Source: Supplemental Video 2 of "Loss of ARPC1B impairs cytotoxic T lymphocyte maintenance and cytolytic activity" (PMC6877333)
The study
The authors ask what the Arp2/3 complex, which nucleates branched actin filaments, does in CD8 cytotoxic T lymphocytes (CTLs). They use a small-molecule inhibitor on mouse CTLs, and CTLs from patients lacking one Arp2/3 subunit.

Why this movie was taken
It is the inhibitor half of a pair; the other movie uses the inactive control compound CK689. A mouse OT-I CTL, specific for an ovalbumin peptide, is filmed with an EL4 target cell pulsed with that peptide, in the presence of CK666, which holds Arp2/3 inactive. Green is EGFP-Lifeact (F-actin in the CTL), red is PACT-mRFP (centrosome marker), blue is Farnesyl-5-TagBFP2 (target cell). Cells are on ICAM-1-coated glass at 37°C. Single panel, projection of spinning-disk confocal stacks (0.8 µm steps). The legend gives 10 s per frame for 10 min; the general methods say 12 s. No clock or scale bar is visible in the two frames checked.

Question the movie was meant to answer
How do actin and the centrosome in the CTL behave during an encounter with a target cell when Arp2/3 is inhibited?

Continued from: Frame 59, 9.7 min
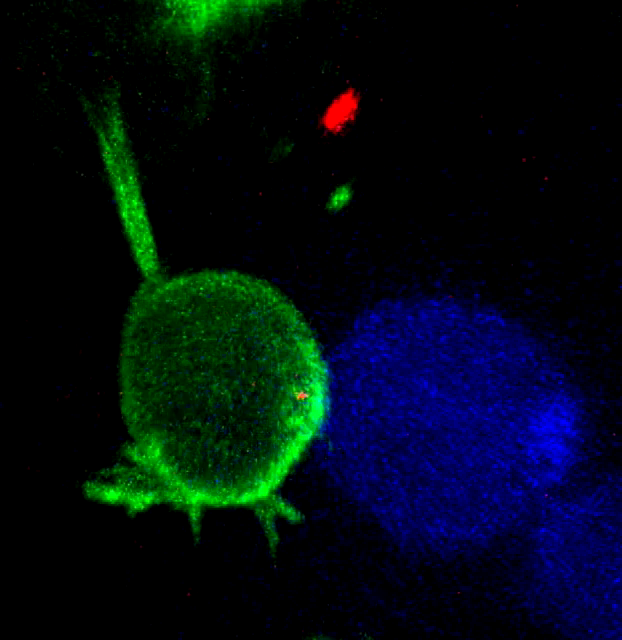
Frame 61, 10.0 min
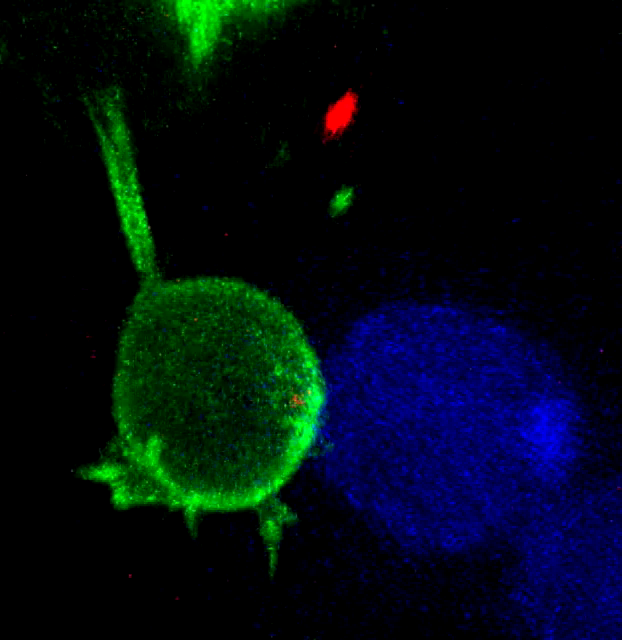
The CTL ends the movie holding its centrosome at the synapse beneath actin that has not stayed clear. The PACT spot looks fainter and more diffuse, but keeps roughly its distance from the contact edge as CTL and target shift slightly together. The inward drift noted at 9.7 min has not continued, though 20 s is too short to say whether the microtubule tether is secure. Lifeact still lines the contact, brightest beside and just below the centrosome, and faint wisps there overlap the farnesyl signal, perhaps fine filaments helping to keep the cells attached.

Away from the contact, one lower spike lengthens as its side branch withdraws and its neighbour shortens, so unbranched protrusion keeps turning over. The tail remains extended; its tip is probably still anchored, to the ICAM-1 glass or perhaps to the neighbouring Lifeact-positive cell, whose faint haze reaches it.

In this cell, then, CK666 leaves centrosome polarisation possible, though it came after a first failed adhesion, while spikes largely replace a lamellipodium and synaptic actin shows no lasting clearance. Attributing those defects to Arp2/3 needs the CK689 control and more cells, and killing remains untested.

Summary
A CTL kills by adhering to a target, reorganising actin at the contact and bringing its centrosome there to direct lytic granules. Under CK666, this CTL stayed elongated and made little headway for about 4 min, exchanging spikes and thin filaments at both ends instead of extending a sustained lamellipodium. The EL4 cell did most of the approaching. After a near-touch at 3.8 min, first clear contact at about 4.2 min failed by 4.8 min. A thin process, grown from the last point of that contact, touched the target again at 5.2 min and broadened into a Lifeact-rich wedge by 5.7 min. The cell body then flowed toward the contact, probably driven by myosin. The centrosome advanced from about 6.0 min, reached the contact side by about 7.2 min and stayed near it to the end, slightly deeper from 9.7 min. Lifeact beside it thinned by roughly 40% between 7.7 and 8.7 min, never below the cortex elsewhere, then refilled by 9.7 min. Meanwhile the CTL rounded up, kept a long tail and built spikes along its lower edge. Formins or Ena/VASP proteins probably made those spikes.

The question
The movie answers partly. In this CTL, the centrosome polarises despite CK666: it is mid-cell at 5.7 min, beside the contact about 2 min after lasting contact, and still close at 10.0 min. That is no slower than the paired CK689 cell, whose centrosome takes about 4.7 min, or the 6.1 min average of untreated CTLs (PMC4448150). In other T cells the formins DIA1 and FMNL1 are needed for centrosome reorientation, while Arp2/3 controls synaptic actin (PMC3708132), which fits. Actin remains dynamic but mostly forms spikes (3.7 and 10.0 min), although a broad wedge does form at 5.7 min. The CK689 cell instead meets its target with a broad actin-rich front, keeps hold, and shows an actin-poor zone flanked by bright actin near its arriving centrosome. Here Lifeact still lines the contact at 7.7 and 10.0 min, so I see no lasting clearance. Short spikes also cover the CK689 cell after contact, so late spikes alone do not mark inhibition. The side-on projection could hide a small central gap, and it cannot prove that the centrosome docks at the membrane. One cell per condition cannot show that Arp2/3 inhibition caused the failed first adhesion or persistent actin. Granule release and killing were not tested.

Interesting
1. The CTL rounds up but keeps a long tail (7.7–10.0 min). Untreated CTLs absorb the uropod in about 4 min (PMC4448150), so at nearly 5 min after contact it is late but within their spread. Its tip may be held by LFA-1 on ICAM-1, or by the neighbouring Lifeact-positive cell that lies close to it, while myosin contracts the body. I am fairly sure of the tail, less of the cause. Imaging LFA-1 and cutting the tail by laser, with CK689 controls and lower ICAM-1, would test this.

2. The EL4 cell gathers a farnesyl patch that first stands out at 4.7 min, as the first contact fails, reaches more than twice the cell's typical brightness by 6.0 min on the side away from the CTL, and persists to 10.0 min. Internal membranes may gather there, but membrane folding, cell rotation or overlap with a neighbour could explain it. Confidence in the patch is high, in its meaning low. Golgi and endosome markers, with unpulsed targets as controls, would help.

3. The contact wedge and the neighbouring Lifeact-positive cell both have broad actin fronts at 5.7 min. Arp2/3 inhibition may be incomplete, or formins may suffice, although earlier work found formins dispensable for synaptic actin (PMC3708132). Confidence is moderate to low, since the neighbour is blurred. Arp2/3 localisation, a CK666 dose series, genetic Arp2/3 loss and formin inhibition would distinguish these.

